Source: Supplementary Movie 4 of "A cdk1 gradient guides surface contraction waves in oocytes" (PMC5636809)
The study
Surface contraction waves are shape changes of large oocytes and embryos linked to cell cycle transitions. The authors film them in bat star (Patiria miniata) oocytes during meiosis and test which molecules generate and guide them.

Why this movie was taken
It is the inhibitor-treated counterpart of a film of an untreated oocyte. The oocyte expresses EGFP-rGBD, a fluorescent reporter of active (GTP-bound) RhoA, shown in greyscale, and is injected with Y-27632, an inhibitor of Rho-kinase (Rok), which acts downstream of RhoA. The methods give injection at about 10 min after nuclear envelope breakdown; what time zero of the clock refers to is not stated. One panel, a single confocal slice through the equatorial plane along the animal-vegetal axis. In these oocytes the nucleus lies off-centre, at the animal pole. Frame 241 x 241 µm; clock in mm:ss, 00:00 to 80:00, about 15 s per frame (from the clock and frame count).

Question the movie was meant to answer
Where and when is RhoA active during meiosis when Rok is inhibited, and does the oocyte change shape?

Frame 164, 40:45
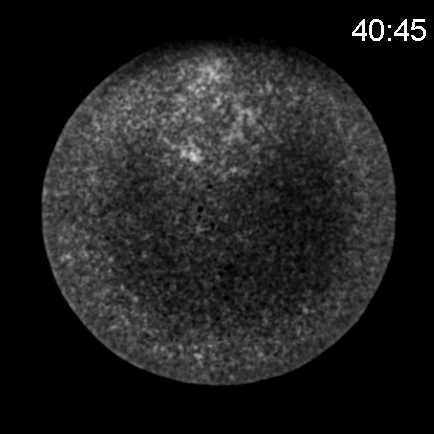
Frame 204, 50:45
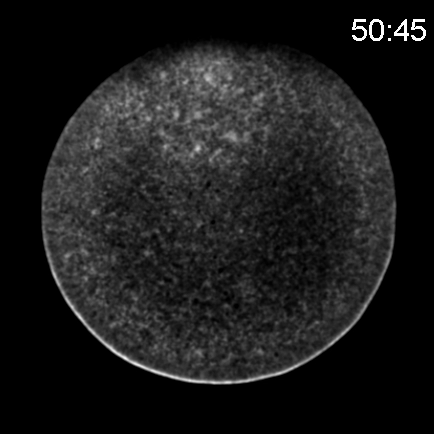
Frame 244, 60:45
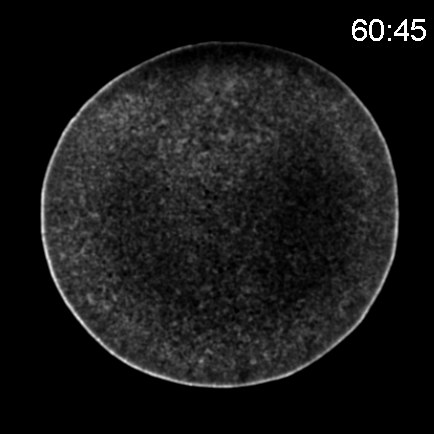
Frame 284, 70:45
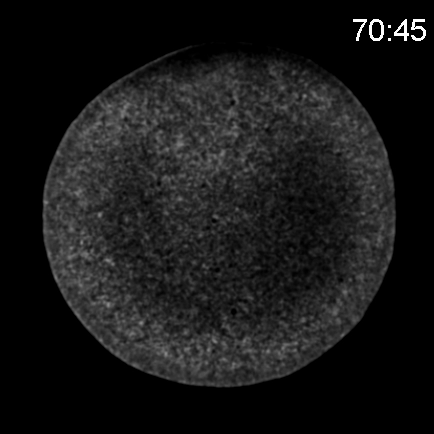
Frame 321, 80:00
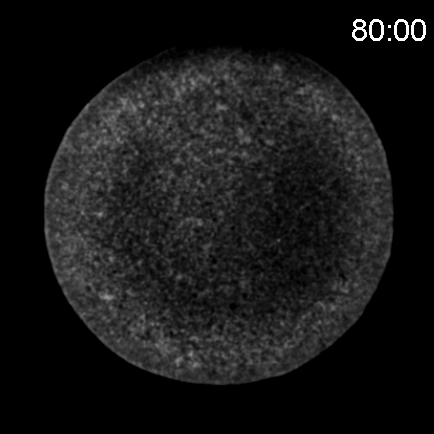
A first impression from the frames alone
RhoA front travels but has no trailing edge: activity becomes a sheet and ends almost everywhere at once. The frames show EGFP-rGBD lining the vegetal pole by about 49:00 and reaching the animal pole by about 57:30. It stays on behind the front and drops nearly together at 63-65 min. Local duration therefore runs from about 16 min (vegetal) to 8-9 min (shoulders), against about 1.5-2.5 min in the untreated film as recorded in the notes. Inference: front and rear of the wave are separable. The front needs no Rok, while the normal rear depends on Rok, myosin contraction, actin-recruited GAP or some other Y-27632 target. The late shutdown would then be a second, cell-cycle-timed off switch that is normally hidden because the local rear acts first.

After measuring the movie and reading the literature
Active RhoA spreads slowly, then fades almost together
In one starfish oocyte given a Rho-kinase inhibitor, active RhoA spread over the surface in about 5.5 minutes, stayed on, and faded within about a minute across the readable cortex; the one untreated oocyte showed a weaker late fading after its narrow wave.

Tests this claim needs but cannot get here: a second treated oocyte, a water-injected RhoA film, another way of blocking Rok or myosin, and a cdk1 sensor. Everything below rests on one treated and one untreated oocyte.

In starfish oocytes a band of active RhoA sweeps from vegetal to animal pole as the first meiotic division ends. The first reader said that under Y-27632 the front still travels, the rear is missing, and activity ends almost everywhere together.

In 1 of 1 treated oocytes the pixels agree. Half-maximum onset moves from 48.75 min at the vegetal pole to 54.25 min at 30-45 degrees from the animal pole, while the end falls at 64.25 to 63.0 min; local duration is 15.5 down to 8.75 min (supported by). There is no splice, and the interior brightens while the cortex dims.

Several measurements limit this. The decay takes minutes. Its direction reverses with threshold. Close to the animal pole the signal is dim and part of it ends near 60 min. The sheet sags before shutdown, most near the animal shoulders.

In the 1 untreated oocyte the band lasts about 3 min locally, but behind it a shelf of 24-46% of peak remains, rises slightly again, and falls at 57.3-58.3 min. So a late fading is not hidden in normal cells. However, it runs vegetal to animal, unlike the treated steepest fall, and the film ends at 59:40 before every latitude is back at baseline. Whether it is the same event is open.

The likeliest account is two-step inactivation: a local drop needing Rok or something below it, as the paper concluded, then a later fading timed by the cell cycle. Cdk1 rising before meiosis II is a plausible but untested cause; the cyclin B film is black at that time, and the early cortical loss at nuclear breakdown was not synchronous. Residual slow feedback remains possible.

The main part is the paper's own: a wave front 'rather than' a band under Y-27632, with negative feedback downstream of Rok, plotted in Fig 2h. That kymograph stops at about 12 min, before the end. PMC9206115 reports that Rho waves in Ect2-loaded starfish oocytes subside between meiosis I and II, so an end of this kind is expected. What is left is a modest addition: how the sheet ends in one oocyte, and a weak late shelf in one control.

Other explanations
1. The paper's statement (band becomes front) plus an ordinary end of the RhoA-on phase, with no new principle. For: fits all data in 1 treated and 1 control oocyte. Against: no measurement. About 0.8; overlaps with the best explanation.
2. Slow residual negative feedback from incomplete Rok inhibition ends the sheet. For: sag before shutdown, largest near the animal shoulders; vegetal first at the 15% level. Against: at 75, 50 and 25% the region activated first goes last. About 0.2.
3. Control shelf is a different event (a late second rise, with shape relaxation), unrelated to the treated shutdown. For: re-rise at 55-57 min, opposite order, shape change at 53-57 min. Against: similar delay from vegetal onset (12-13 against about 15 min). About 0.4.
4. Bleaching, focus, reporter or display artefact. For: single focal plane. Against: interior rises as cortex falls, no frame discontinuity. About 0.05.
5. Injection or a non-Rok target of Y-27632 makes the sheet. For: no water-injected RhoA film. Against: water-injected oocytes still contract (Fig 2e), though this is shape, not RhoA. About 0.15.
6. Slower cell cycle in the treated oocyte. Untestable with one cell each.

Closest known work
Nearest: PMC5636809 (source, opened): same front without a rear and same inference of Rok-dependent negative feedback; it does not describe how the sheet ends. Next: PMC9206115 (opened, passages): in Ect2-loaded starfish oocytes Rho waves start with polar body emission and subside between meiosis I and II; RGA-3/4 is an actin-dependent Rho inhibitor that leaves the cortex between the divisions. It differs in Ect2 overexpression, no Rok inhibition and no latitude-resolved end. PMC4905281 (opened, passages): Rho waves begin throughout the blastomere cortex at anaphase. PMC6264906 (opened, passages): flows in the contraction wave; RhoA shutdown not found. PMC7072822 (opened, passages): nothing found on cdk1 return before meiosis II. PMC4849138 not available; PMC9635278 seen only as a citation. Left as new: the measured end of the sheet in 1 treated oocyte and the weak late shelf in 1 control.

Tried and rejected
Splice, repeats and intensity steps: none. Cyclin B film for cdk1 return: clipped to black, uninformative. Myosin film for a late end: myosin still cortical at 60 min, so neither confirmed nor testable further. Treated animal-pole values: dim, excluded from the timing claim but reported. Withdrawn from my first draft: that shutdown starts on the animal side (reverses at the 15% level and in the control), that it is synchronous in the control (it runs vegetal to animal over about 1 min), and that it is 'Rok-independent' as a finding (needs verified inhibition). Rejected the reader's 'normally hidden'. Searches found no paper on the end of the sheet under Rok inhibition.

